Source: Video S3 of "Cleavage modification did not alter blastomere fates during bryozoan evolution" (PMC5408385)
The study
The authors film live embryos in 4D (3D stacks over time), trace individual cells by hand, and combine this with MAPK staining and gene expression to compare bryozoan development with that of spiral-cleaving animals.

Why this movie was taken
It compares matching cells of the four embryonic quadrants in two untreated wild-type embryos, wt1 (left) and wt3 (right), both recorded from the animal pole. Imaging is label-free differential interference contrast, with 40–60 optical slices every 40 s at 15 °C. The discs are computer cell models from Simi BioCell marking tracked cells, not a fluorescent stain. Colour highlights the lineage of one quartet (1qe11), from the 4-cell stage (about 3 h post activation): quadrant A green, B blue, C purple, D red. Colours may look different in early or dim frames. Playback speed, scale and exact start and end times are not given for this movie.

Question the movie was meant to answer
How do the divisions of the corresponding quartet cells in the four quadrants compare in timing, and is this the same in both embryos?

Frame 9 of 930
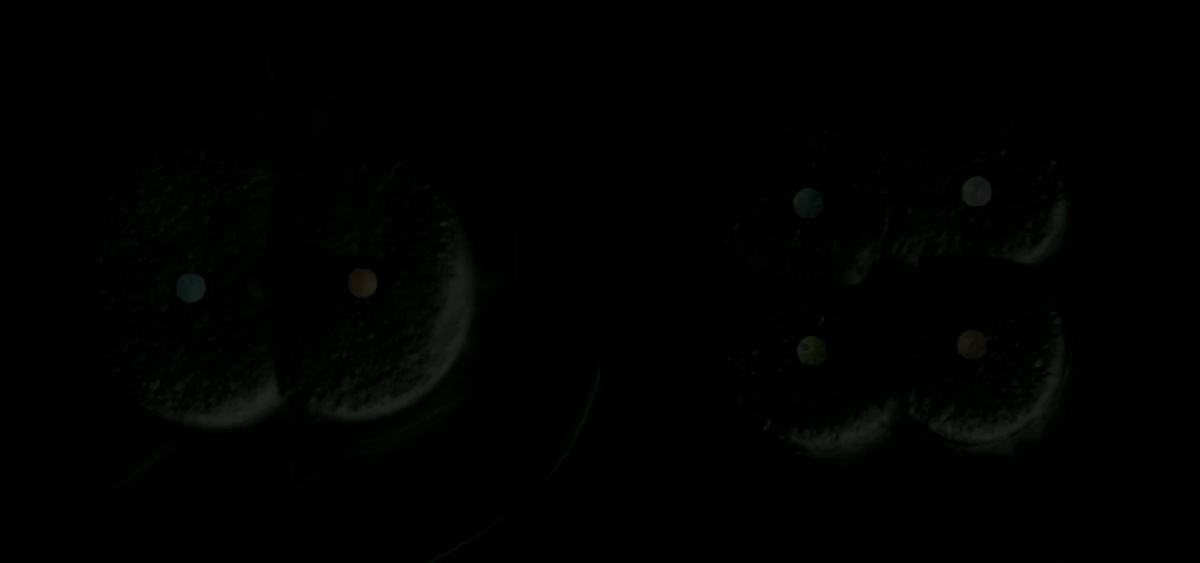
These are two embryos of the bryozoan *Membranipora*, seen from the animal pole, at the start of cleavage, when the egg is divided into smaller cells without overall growth. From other work, the first two divisions run along the animal-vegetal axis, at right angles to each other, and yield four equal blastomeres, the founders of quadrants A to D. The third is equatorial, and the next runs parallel to the first plane, so the pattern is biradial rather than spiral (PMC5104510). Each blastomere repeats a cycle of DNA replication, spindle assembly and furrowing, driven by a cell-cycle clock that is probably mostly maternal at this stage. The 1q cells are animal descendants of the quadrants; following 1qe11 tests whether matching cells keep the same clock or one quadrant departs from it, and whether both embryos agree.

The two embryos are now at different stages. Wt1 has two large, nearly equal cells meeting along one cleavage plane, each with one tracking mark, so its quadrants do not yet exist. Wt3 has four similar, granular blastomeres with a mark in each. A deep cleft separates B from A and C from D, while B–C and A–D meet at shallower notches. Fresh sisters are usually the ones that stand apart, so the cleft is probably the second cleavage furrow, only minutes old, and the shallower seam between A/B and C/D the first plane. Nothing yet distinguishes one quadrant physically.

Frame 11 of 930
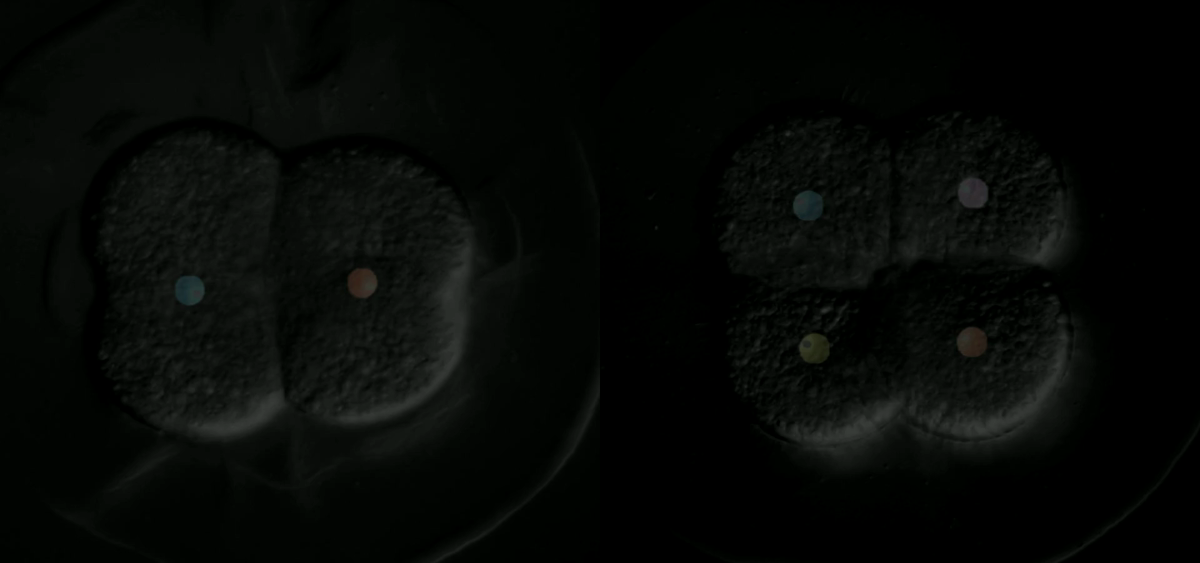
Cleavage has probably advanced little over these two frames; the picture is mainly brightening enough to show the cells' borders. In wt1 there are still two blastomeres, joined along a continuous membrane. The outer margins now look slightly flattened or notched opposite that membrane, where a second furrow would cut each cell at right angles to the first plane. This may be the actomyosin ring starting to constrict as wt1 approaches the 4-cell stage, but no membrane yet crosses either cell and each keeps one tracking mark, so it is only a hint.

In wt3 the four blastomeres are still undivided and similar in size. The sisters on either side of the fresh second-cleavage cleft already meet closely toward the embryo's centre, leaving mainly outer notches. They are probably re-adhering after cytokinesis, although the dim start may have made the cleft look deeper than it was.

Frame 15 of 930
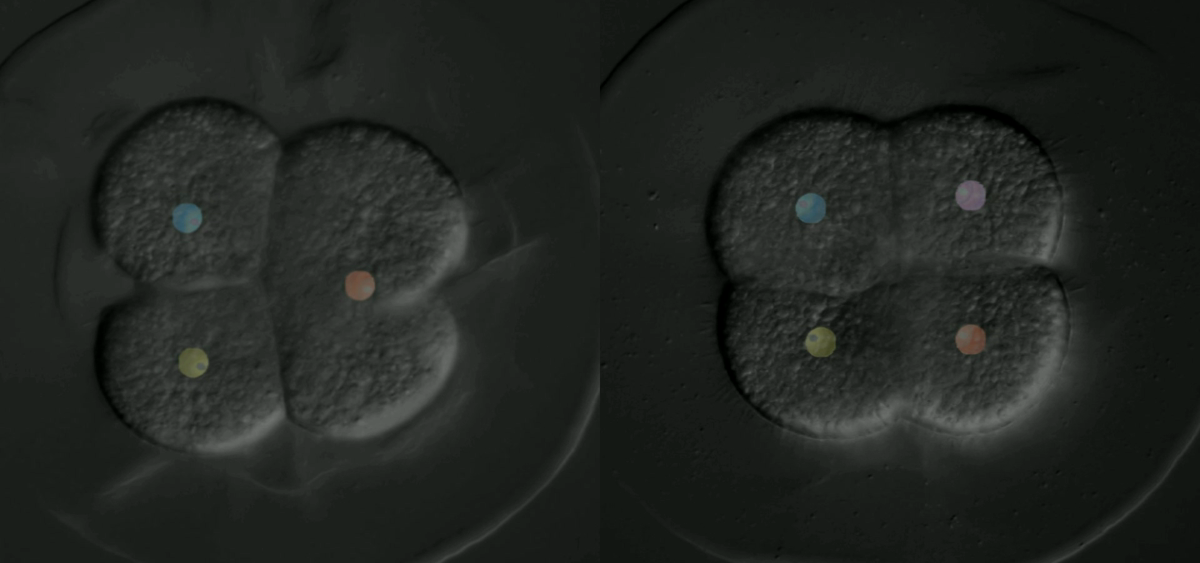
Wt1 is completing its second cleavage, and its two blastomeres are slightly out of step. The AB cell has split into A and B, with a new membrane running from the outer notch to the first cleavage plane. The CD cell is still furrowing: its cleft cuts in from the outer margin but stops short of the inner contact, so C and D probably still share cytoplasm. The outer notches I called only a hint were therefore real furrows.

The actomyosin ring probably draws in the free surface more easily than the side held against the sister cell, which would explain the outside-in ingression. CD's lag may reflect a slightly later mitotic exit or slower furrowing. Its single mark does not show that its nucleus is undivided, because marks are placed by hand.

In wt3 all four blastomeres remain undivided, so it is still ahead. Wt1's AB/CD plane lies as wt3's shallower seam does, which fits reading that seam as wt3's first cleavage plane.

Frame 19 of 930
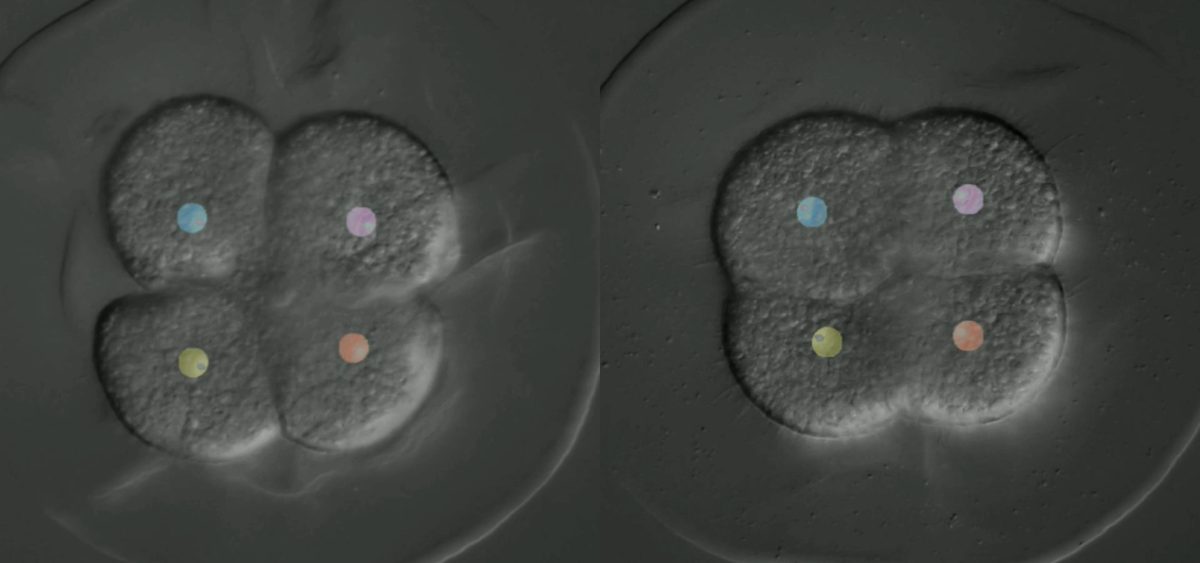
Wt1 has reached the 4-cell stage. The CD cell is now tracked as C and D, and its furrow runs inward from the outer cleft to near the centre of the embryo, where the border blurs. The marks separate within two frames of my describing a single CD cell, about four frames after A and B did. At one image stack every 40 s that is a lag of two to three minutes, which fits a small offset in furrowing better than a different cell-cycle programme, although I can't tell whether the last cytoplasmic bridge between C and D has closed.

A and B are also rounding up: B's outline has become more curved and the outer gap between the two has widened. Cortical tension probably exceeds adhesion across this young contact; in many embryos, sister cells round up like this at the end of division and flatten together again later.

Wt3's four blastomeres remain undivided and keep broad contacts, consistent with being further into the same interphase. Both embryos now have all four quadrant founders, but wt3 had its set earlier, so cell-cycle lengths must be compared from each embryo's own division.

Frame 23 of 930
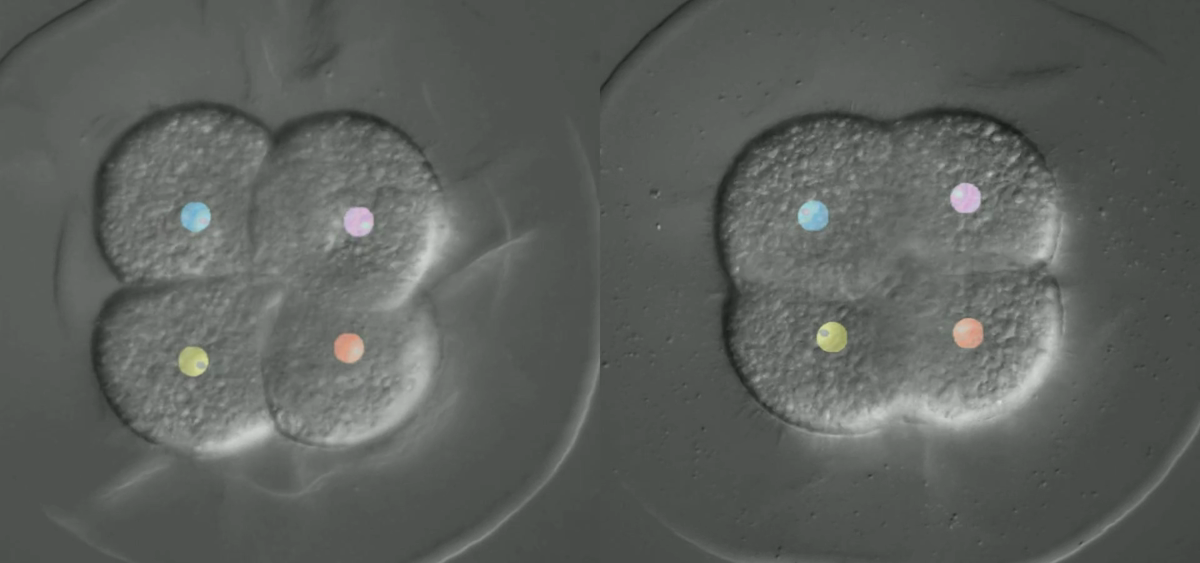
Wt1's new blastomeres are settling back against each other after cytokinesis. A and B, which had rounded apart, have closed most of the gap between them and now share a flat border running to the embryo's centre. This supports the re-flattening I suggested: cortical tension probably falls as the cells enter interphase, letting adhesion spread the contact.

The first cleavage plane, nearly straight before, now bows where C bulges into B and D into A. A curved border usually means the convex cell has the higher internal pressure or cortical tension, so C and D may still be stiffer because they finished dividing slightly later. A small change in focal depth could exaggerate this curve. The cleft between C and D remains open at its outer end, which fits their lag.

Wt3 keeps four undivided blastomeres with broad contacts, so both embryos remain at the 4-cell stage and no quadrant has started its third cleavage.

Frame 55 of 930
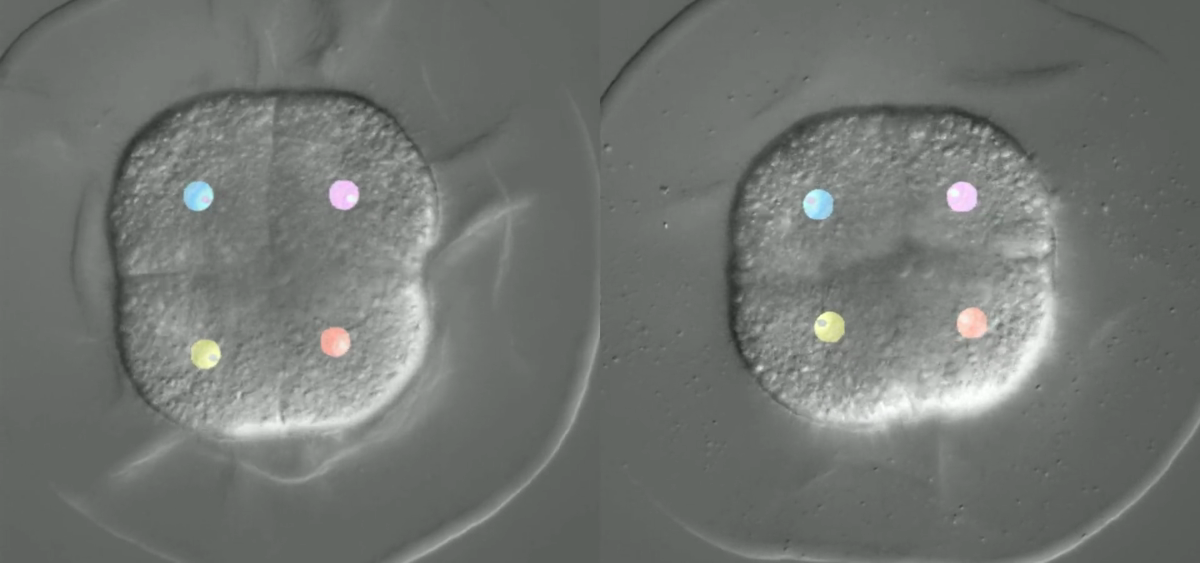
The four blastomeres in both embryos are tightening against one another during interphase, which turns a loose, lobed quartet into a compact, rounded square. In wt1 the bowed first-cleavage border straightens early, so any extra stiffness in C and D was brief. The outer notches then fill in more slowly as contacts spread, probably because adhesion is now outcompeting cortical tension. Wt3's notches also flatten.

The C–D notch in wt1 shrinks but outlasts the others. A furrowing lag of only two to three minutes can't easily explain that, so I would now look to a local difference in contact or cell shape instead.

Granules become sparse around wt1's centre while staying coarse at the margin. Clear cytoplasm may be gathering toward the animal pole before the next mitosis, though a shift in focal plane could look the same. Each quadrant still has one mark and no new furrow is visible, so third cleavage has not been recorded in either embryo, and wt3's head start has not yet shown up as an earlier division.

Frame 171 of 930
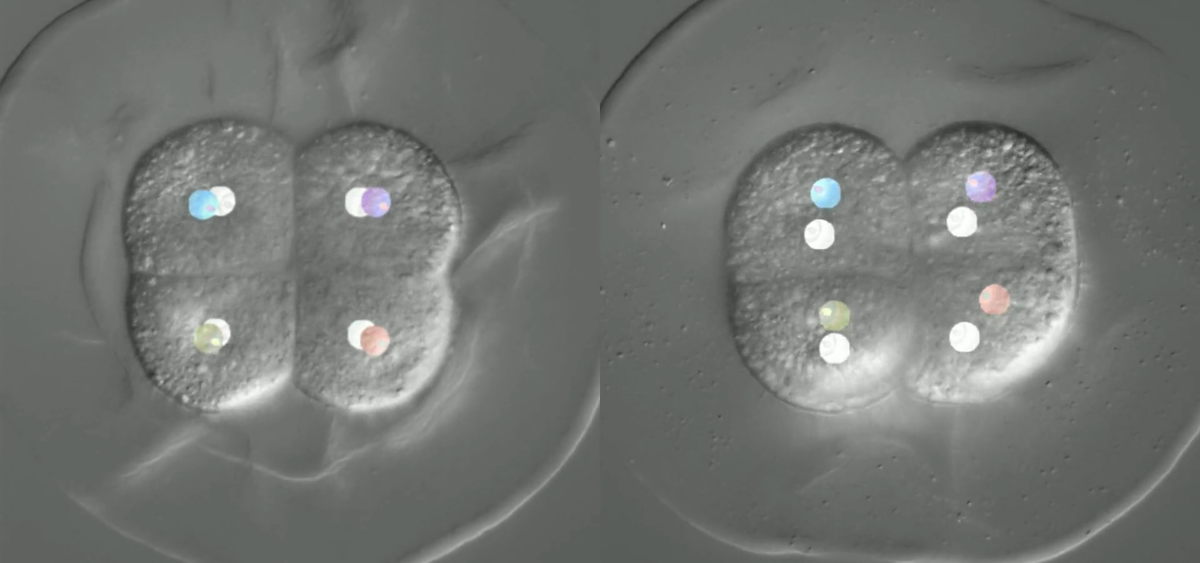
The third cleavage has taken both embryos from four to eight cells, and a new round of cell rounding is now under way. Each compact quartet rounds up and notches around division. Wt3 divides first, by about eight to twelve frames, or five to eight minutes, so its head start finally shows in its behaviour. In both embryos A and B gain paired marks first and C and D follow, within about a minute in wt3 and three to four minutes in wt1. The small A/B lead of wt1's second cleavage is therefore repeated one cycle later.

The coloured marks are probably the animal 1q cells and the pale ones their vegetal sisters. Wt1's pairs nearly overlap, as expected if spindles point along the animal-vegetal axis, toward the viewer. Wt3's pairs are initially offset in a similar direction, which suggests a tilted embryo rather than a spiral twist.

Both embryos flatten again, then the seam between AB and CD opens at both ends while A–B and C–D stay joined. Rising cortical tension before fourth cleavage could explain this two-sided shape, but no new division is marked. Wt1's C–D notch did close before third cleavage, so it was not permanent.

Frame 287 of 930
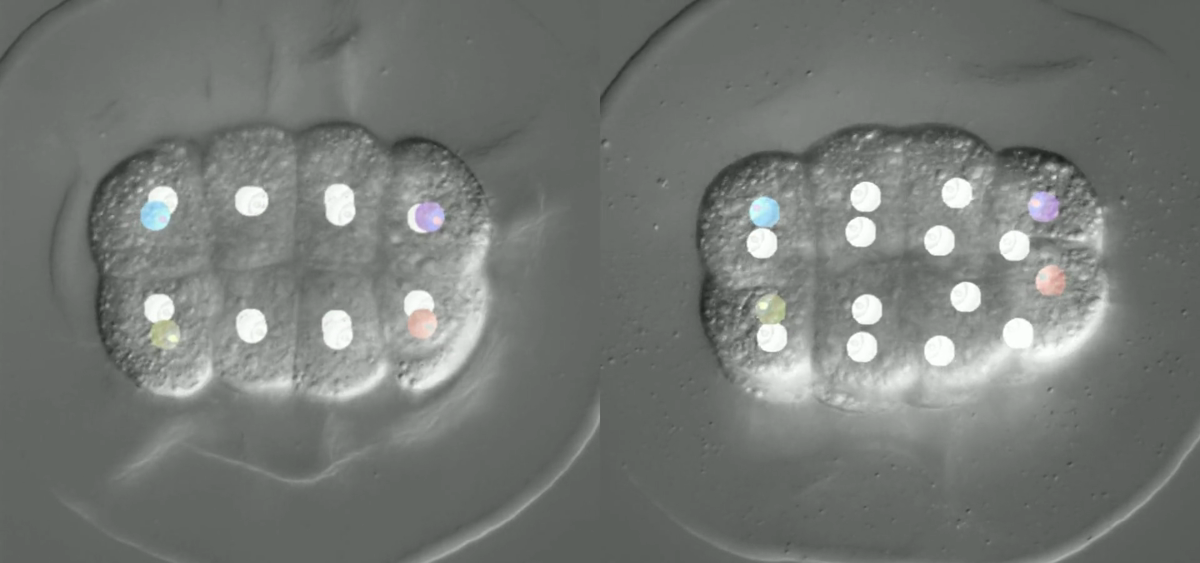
Fourth cleavage has taken both embryos from eight to sixteen cells, turning each compact quartet into a two-by-four array. Every quadrant splits along a furrow parallel to the AB/CD seam, so the spindles probably lie across that seam, mirrored on either side. This produces biradial symmetry, without the oblique tilt of spiral cleavage, and agrees with earlier accounts of this species, in which this division parallels the first plane (PMC5104510). The seam's earlier gaping now looks like rounding before this mitosis.

The round is not quite synchronous. Partway through, the animal cells already have paired daughters, while single vegetal marks remain midway between them in wt1's A, C and D and in wt3's C; these later separate too. The vegetal tier therefore probably lags slightly, perhaps because yolk or cell size slows its cycle, although overlapping marks could hide a daughter.

The highlighted line follows the outer animal daughter in all four quadrants. These daughters are born slightly out of step: in wt1 B's first, then A's, C's and D's, spread over about eight minutes; in wt3 A's, B's and D's almost together and C's about two minutes later. They first bulge apart across deep clefts, then flatten back as adhesion recovers. No fifth cleavage is recorded.

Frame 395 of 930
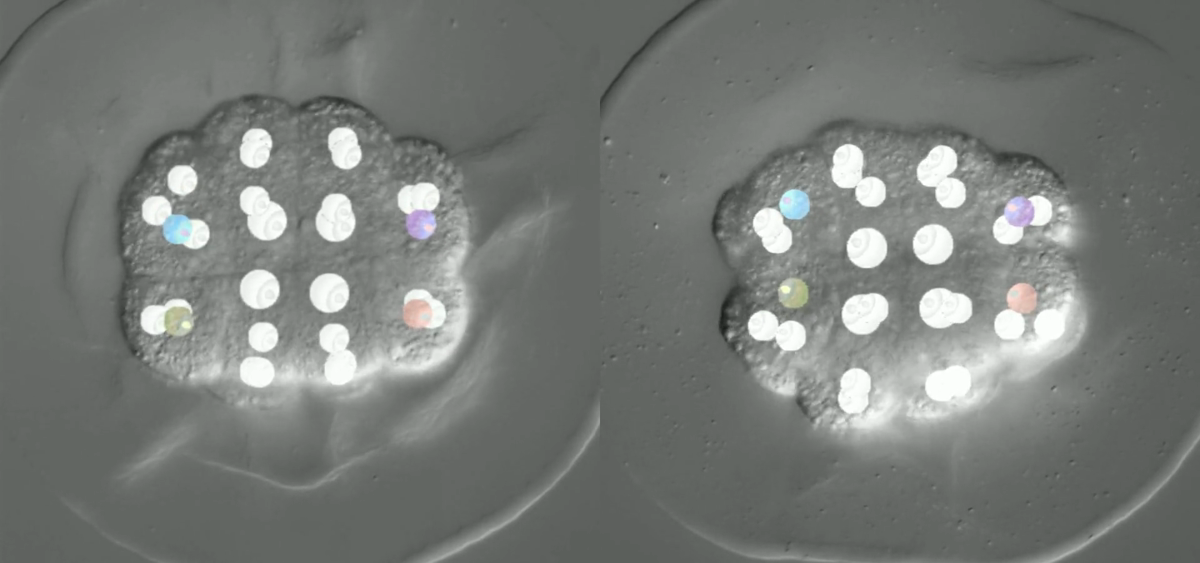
Fifth cleavage is no longer synchronous across the embryo: position within a quadrant now affects cell-cycle length. After a compact interphase, both inner columns round up and bulge outward. Their cells divide parallel to the AB/CD seam, at right angles to the previous round, leaving daughters around the animal pole and others toward the margin. The outer vegetal cells also gain paired marks, yet the outer animal cells carrying the highlight mostly remain single. Wt3 therefore has about seven marks per quadrant, or 28 cells. The vegetal lag at fourth cleavage is thus not a lasting rule.

A quadrant difference also appears. In both embryos the inner animal cells of A and B divide before those of C and D, with wt3's C last. This may be a small offset inherited from second cleavage, though quadrant-specific control is possible.

In wt1's B, a new mark has just appeared beside the highlighted one, probably the first outer animal cell to divide. Its counterparts in both embryos show no such division yet.

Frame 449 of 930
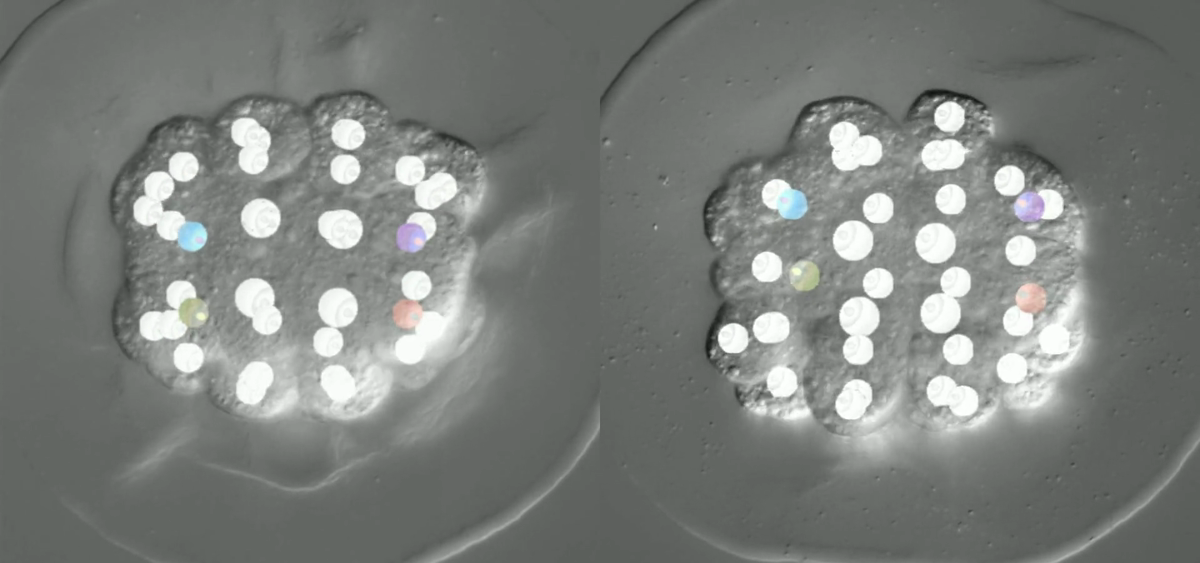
The outer animal cells have finished the delayed part of fifth cleavage, bringing both embryos to about 32 cells, eight marks per quadrant. In wt1, B goes first, followed by A, C and finally D; in wt3, A leads, B and D follow close together, and C is last. The A/B side therefore starts this division in both embryos, but the lag is small and the order within each side varies. That fits a cell-cycle length set mainly by position in the quadrant, with slight quadrant offsets on top.

Sixth cleavage then begins unevenly. In wt3, an inner cell in each quadrant gains a second mark near the animal pole, A first, while marginal cells round up and bulge between deep clefts. In wt1, the outer groups gain marks instead, A and B before C and probably D. Crowded marks leave it unclear which outer cells divided, so I wouldn't yet assign this division to the highlighted line or read it as a true difference between embryos.

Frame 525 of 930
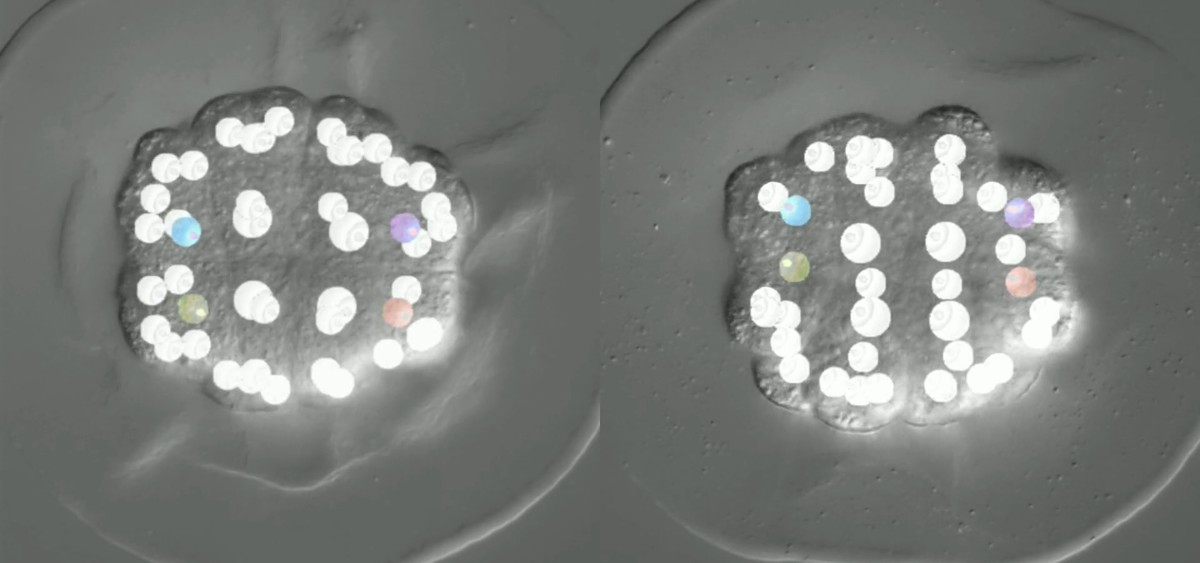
Both embryos settle after the earlier rounding, then their marginal cells divide again, so mitosis now comes in local waves rather than whole-embryo rounds. Wt1's scallops smooth out and wt3's deep clefts close, probably as cells enter interphase and rebuild adhesion. Few cells gain marks in this quiet stretch, apart from wt1's inner B and C cells, whose overlapping marks separate. The inner-versus-outer contrast I drew between the embryos was therefore at least partly timing or overlap.

Tight clusters of marks near the margin then spread into rows along it, suggesting tangential spindles that share the edge among more cells. In wt1, B and A lead, C follows and D has not visibly joined; in wt3, A and B have started while C has not. The A/B lead recurs, but wt3's head start no longer shows at the margin.

Each quadrant keeps one highlighted mark, with no clear division of that cell. Matching 1q cells thus appear to share a longer cycle, though crowding could hide a sister.

